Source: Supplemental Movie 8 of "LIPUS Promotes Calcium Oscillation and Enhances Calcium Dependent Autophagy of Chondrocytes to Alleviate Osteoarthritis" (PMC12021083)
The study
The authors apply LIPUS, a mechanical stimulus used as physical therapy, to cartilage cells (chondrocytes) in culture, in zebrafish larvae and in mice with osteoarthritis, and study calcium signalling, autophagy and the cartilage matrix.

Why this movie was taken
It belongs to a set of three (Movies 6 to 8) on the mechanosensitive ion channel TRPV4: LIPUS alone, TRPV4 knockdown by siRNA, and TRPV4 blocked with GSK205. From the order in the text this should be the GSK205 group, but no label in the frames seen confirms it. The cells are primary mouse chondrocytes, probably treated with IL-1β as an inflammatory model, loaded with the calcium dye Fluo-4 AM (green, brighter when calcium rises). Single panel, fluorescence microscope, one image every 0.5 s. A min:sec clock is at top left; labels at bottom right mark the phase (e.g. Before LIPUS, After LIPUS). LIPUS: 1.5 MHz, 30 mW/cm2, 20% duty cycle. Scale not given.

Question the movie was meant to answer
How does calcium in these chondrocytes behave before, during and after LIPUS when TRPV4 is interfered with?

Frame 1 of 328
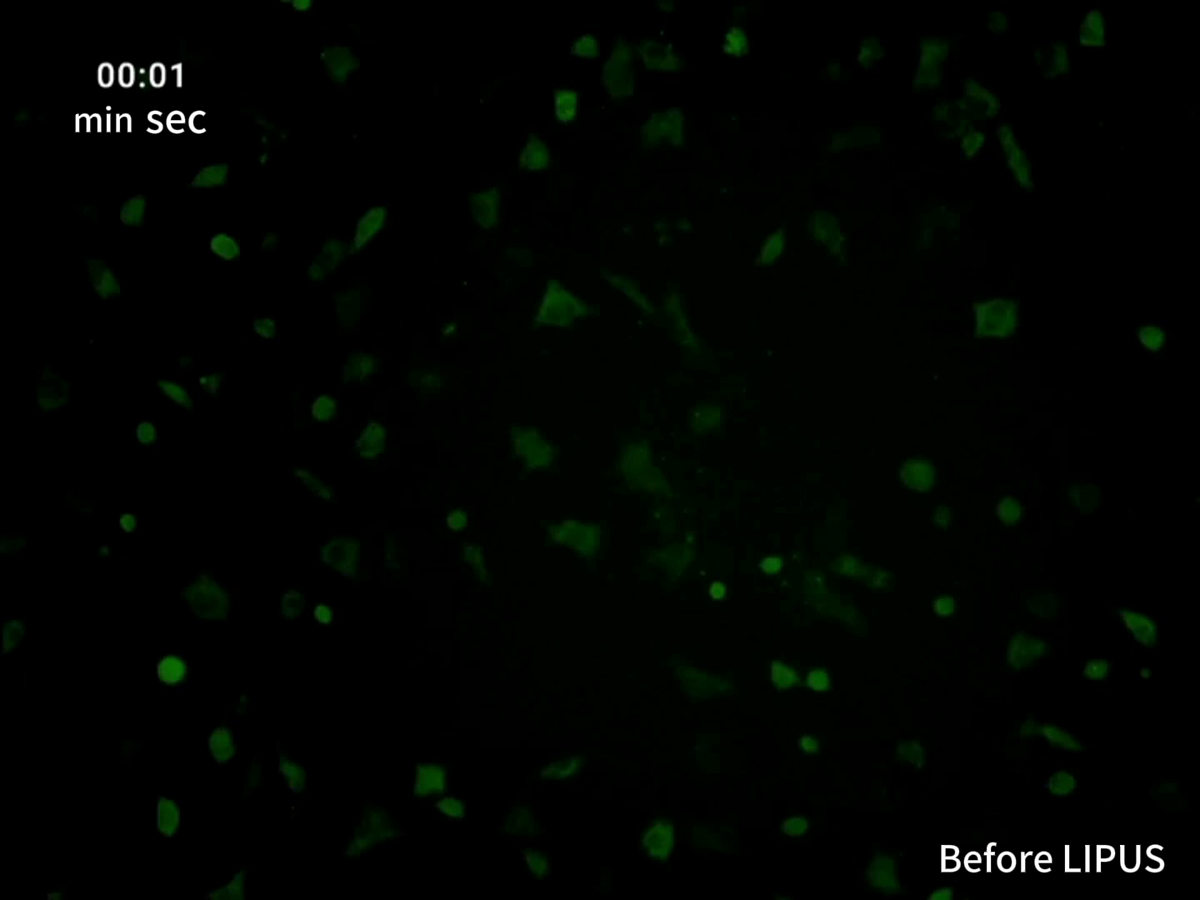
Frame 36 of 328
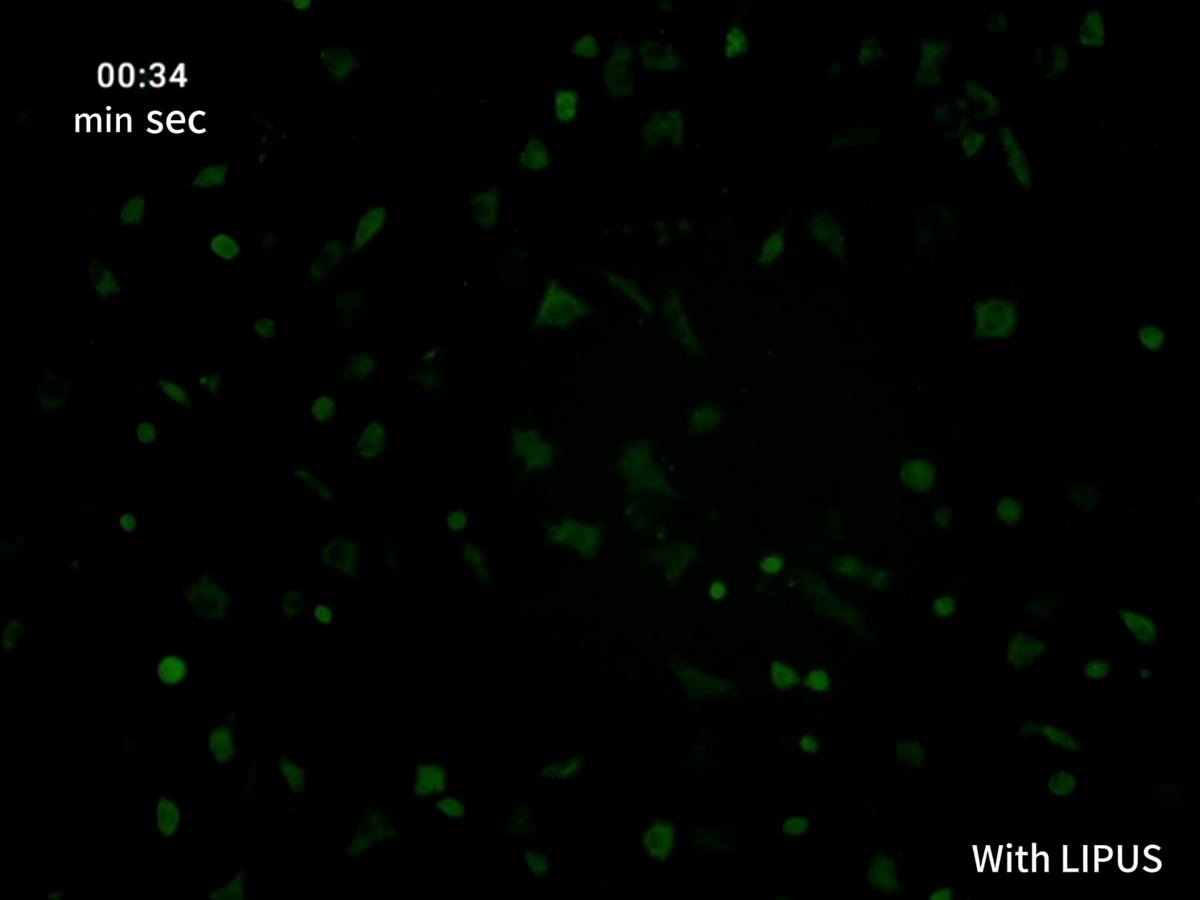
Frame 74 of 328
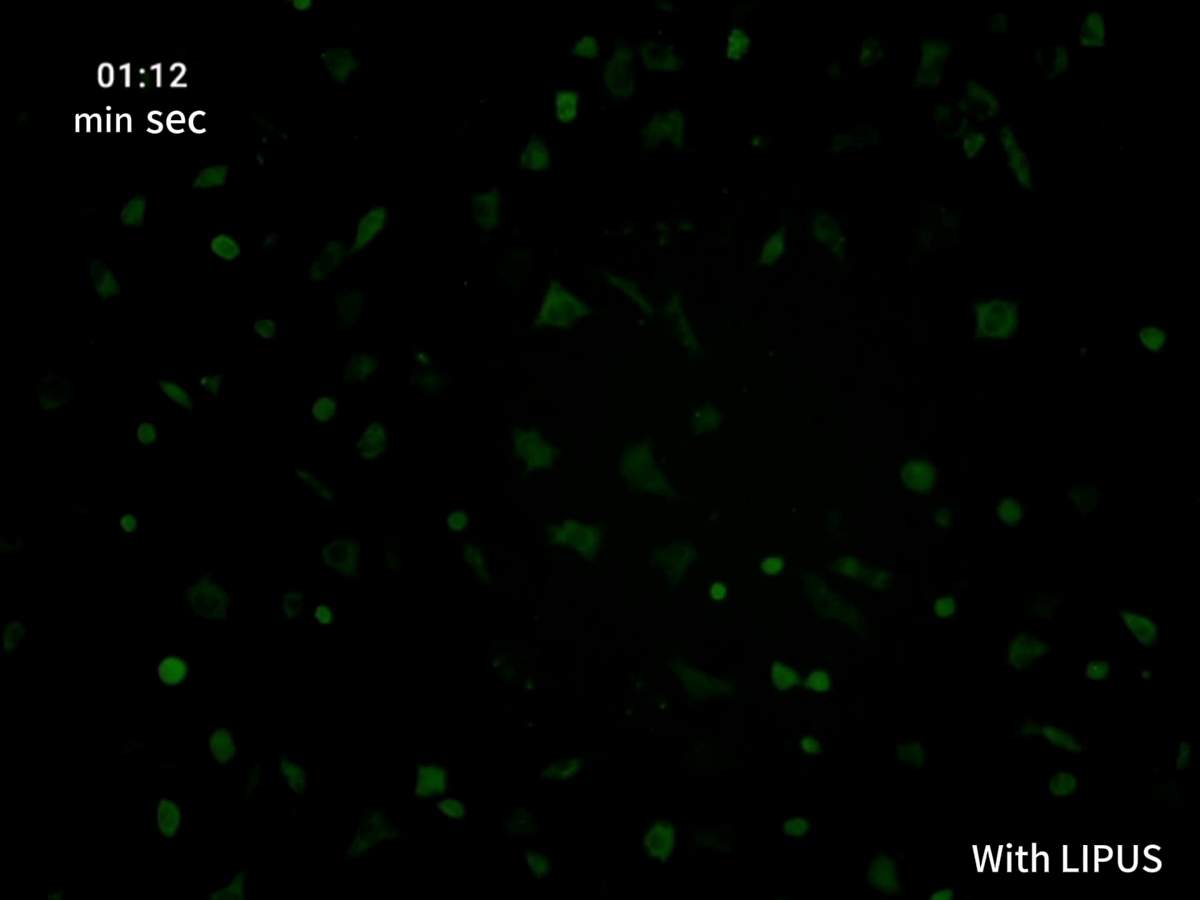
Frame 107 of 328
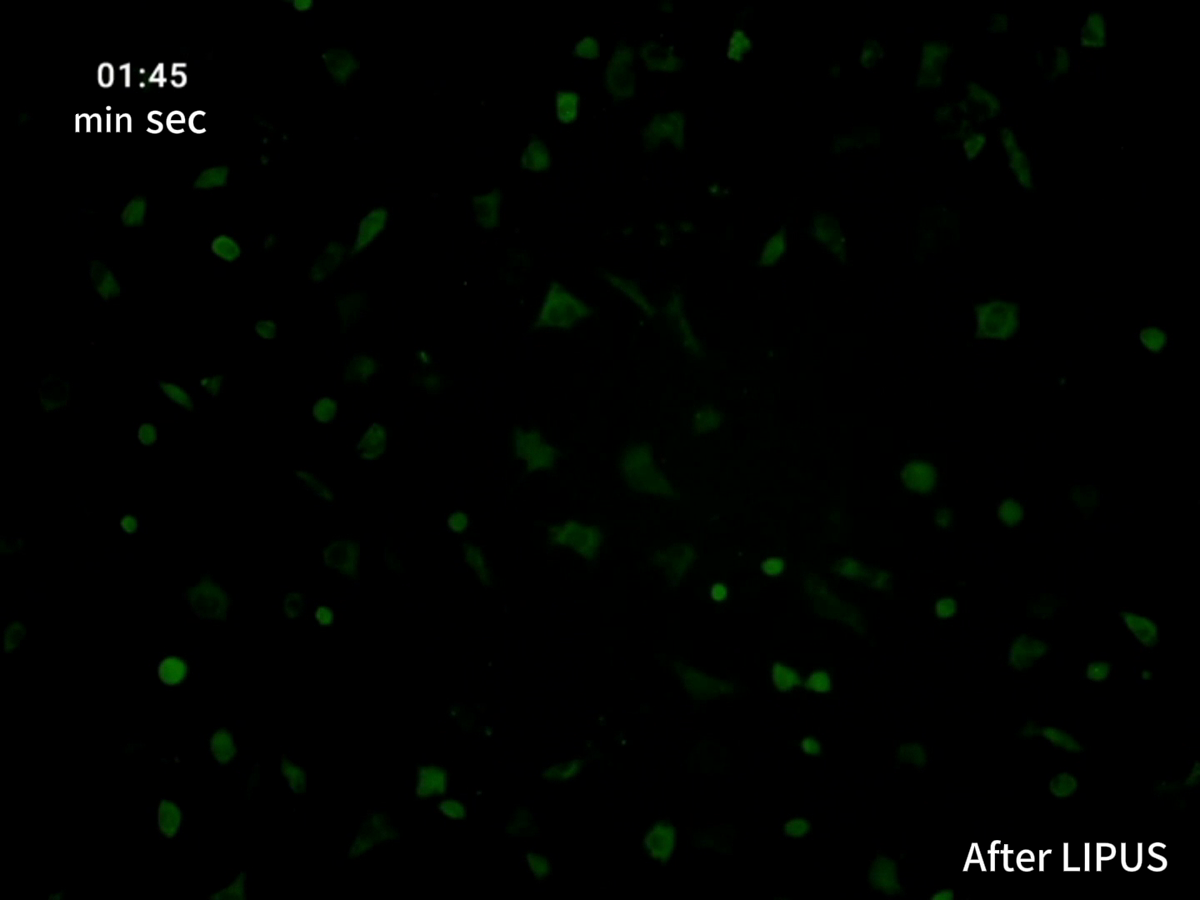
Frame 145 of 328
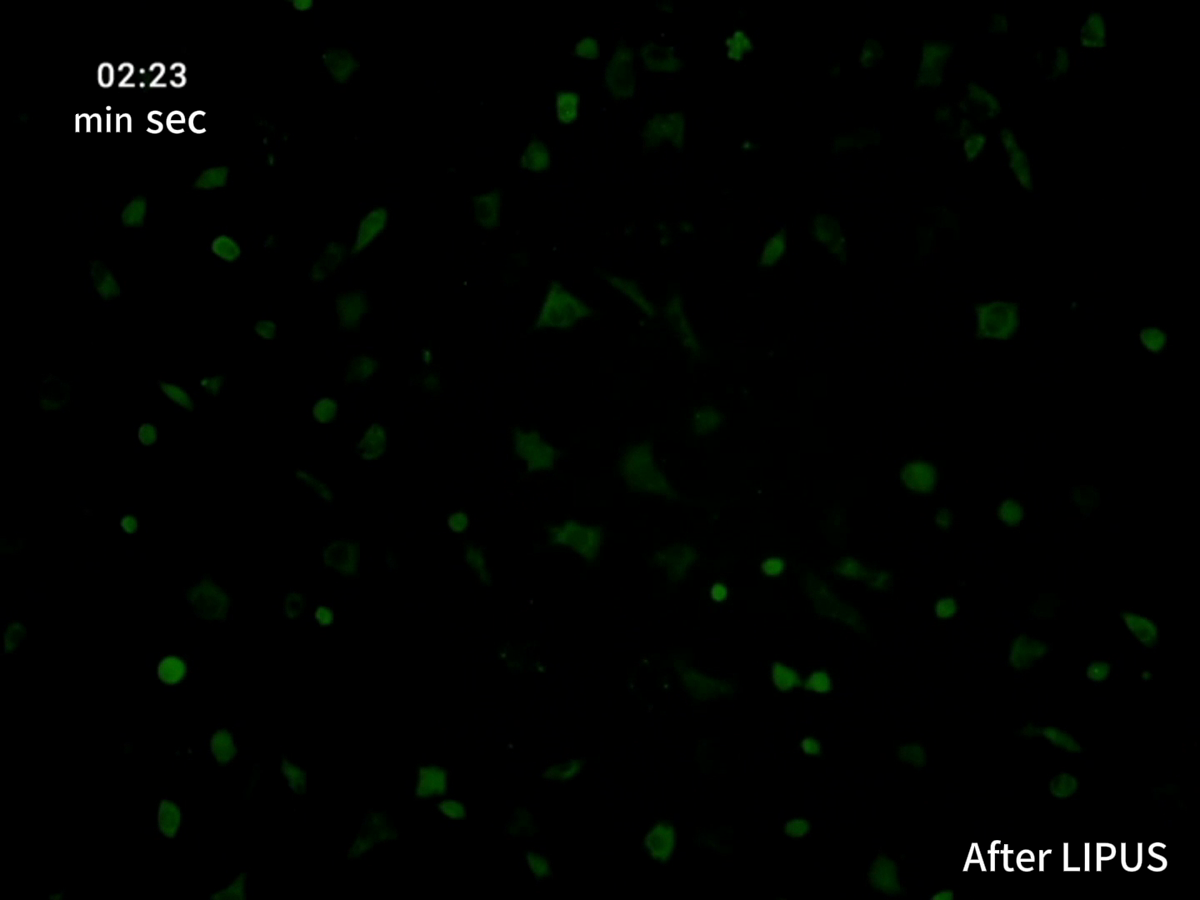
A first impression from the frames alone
Free particles seem to report a fluid flow that starts with LIPUS, reverses after it and decays over minutes. Read by eye from the close-ups, the puncta near the middle creep slowly at rest (frames 1 to 26). They move off together in another direction soon after LIPUS starts (about frames 35 to 61). After LIPUS, single specks drift roughly the opposite way, fast at first and slowing until almost still by frames 283 to 300. Two well-separated specks slow in a similar way. If real, energy from LIPUS reached the medium, which makes weak acoustic coupling a poorer explanation for the calcium silence. It would also mean the cells received shear, and perhaps warming, besides the acoustic force. Streaming should stop within seconds of switch-off, so a minutes-long decay fits thermal convection, or the medium or stage settling, better. TRPV4 is known to be heat- and flow-sensitive, so the channel under test could be gated by this by-product. The notes treated the particles only as debris.

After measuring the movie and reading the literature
Ultrasound stirs the dish while calcium stays quiet
In one dish of cartilage cells, tiny glowing specks show that the fluid jumps into motion within seconds of the ultrasound starting, reverses within seconds when it apparently stops and then slows over about three minutes, so ultrasound energy very probably reached this dish although its cells are reported as almost silent.

Three tests this claim needs could not be run: a transducer-off sham of the same dish, a temperature reading, and tracers at known depth. The flow is counted in one movie only.

Within that movie the specks are a working flow gauge. They pass over the chondrocytes, creeping at 0.2-0.7 px per frame before ultrasound. One to three frames after the 'With LIPUS' label at frame 32, 7 of 7 usable tracks (4-5 separate objects) accelerate down and left, to about 5-7 px per frame. At frames 97-98, some 5 s after the 'After LIPUS' label, 8 of 8 tracks (5-6 objects) turn round. They retrace much of the path and slow; 4 of the 7 followed to the end come nearly to rest, while 3 still drift sideways at about 0.7 px per frame. Attached cells creep about 2 px against nearly 290 px for particles, so stage drift, splicing and compression are excluded.

The first reader preferred slow heating to streaming. In 5 of 5 fitted tracks the jumps at on and off are opposite and similar in size (off 72-90% of on), as prompt streaming predicts. Yet speed halves under constant sound, and a reversed flow remains and fades over about 2 min in the best-tracked cluster. A slow opposing flow is therefore inferred, though its build-up time could not be fitted. Warming is its likeliest source, at about even odds. LIPUS-timed creep of the cell layer supports this in 2 of 5 LIPUS movies (8 and 11), weakly in Movie 2, not in 6 or 7; it is absent in the no-LIPUS Movie 1. Against it, Movie 8 creep returns in only one axis and Movie 6 shifts 3 px long after LIPUS, so gel, stage or handling remains a real rival.

For the biology: in this dish, by text order the GSK205 group, acoustic energy very probably reached the medium, so complete coupling failure is a poor explanation of the silence in Fig. 5F. Equal dose between groups is not shown, because the other LIPUS movies opened have no usable free particles. 'After LIPUS' is not a rest condition here. No effect of flow or heat on TRPV4 was tested.

The text and figures viewed report no flow; the images of Figs S1A and S7A could not be opened. The nearest paper opened, PMC8510583, already uses ultrasonic streaming as a cell stimulus. What is left as new is the reversal and slow fade in a LIPUS calcium dish, mainly a warning about a missing control.

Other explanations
(a) Thermal convection alone (first reader's preference): for, minutes-long fade; against, changes of 4-5.5 px/frame within 2-3 frames at both ends. About 0.1. (b) Streaming plus mechanical back-flow (surface levelling, gel or stage relaxation) as the slow part: fits the reversal and could also explain cell creep; about 2 min is long for liquid levelling in an open dish. About 0.35 for the slow part. (c) Operator touching or moving the probe at start and end: fits timing, and the reversal coming about 5 s after the 'After' label allows it; against, flow is sustained for 60 s and cells show no sudden step above about 0.1 px at either end. About 0.15. (d) Radiation force on particles without bulk flow: leaves no reverse motion after off; unlikely as the whole. (e) Stage drift, splice or compression: excluded; cells stay within about 2.6 px while particles travel about 290 px out and 250 px back on smooth tracks. (f) Unrelated convection: baseline drift of 0.2-0.7 px/frame exists, and late sideways motion (0.67-0.77) may be this, but it cannot give the two steps.

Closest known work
Nearest opened: PMC8510583 (passages): micropipette-guided low-intensity ultrasound on cultured neurons, comparing pressure-dominant and streaming-dominant conditions by calcium imaging. Same: ultrasound streaming treated as a mechanical input to cells. Differs: neurons, ASIC1a rather than TRP/Piezo, and no reversal or slow fade in the passages read. Also opened: PMC11055729 (passages): LIPUS-TRPV4 in chondrocytes; cites a 0.5 C rise after 10 min and a mainly non-thermal action; no flow found. Openings only: PMC7804118 (streaming shear and Piezo1); PMC4292031, PMC8347617, PMC4490766 (fields, standing waves, thermal effects in dishes and plates); PMC7618173 (thermoacoustic streaming); PMC5698423, PMC1959246, PMC7948745 (TRPV4 and shear in endothelium). Left as new: flow that reverses at the end of LIPUS and fades over minutes in a LIPUS calcium-imaging dish, in one movie. Seven searches were made; the closed literature was not covered.

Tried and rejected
Whole-frame phase correlation for drift: rejected, pinned by static caption text; replaced by per-cell registration. First linker lost tracks at the velocity jump. Tracks locked on stationary features (G, H, A, UL450) were not used. Position decay fits were unstable in most tracks; velocity fits worked, with build-up time at its bound in all. Moving tracers sought in Movies 6, 7, 2 and 11: none usable. In Movie 1 one of the specks gave 1.04 px/frame in f34-44, a single window not shared by the others. No micrometre speeds or shear values: scale and height above the cells unknown.

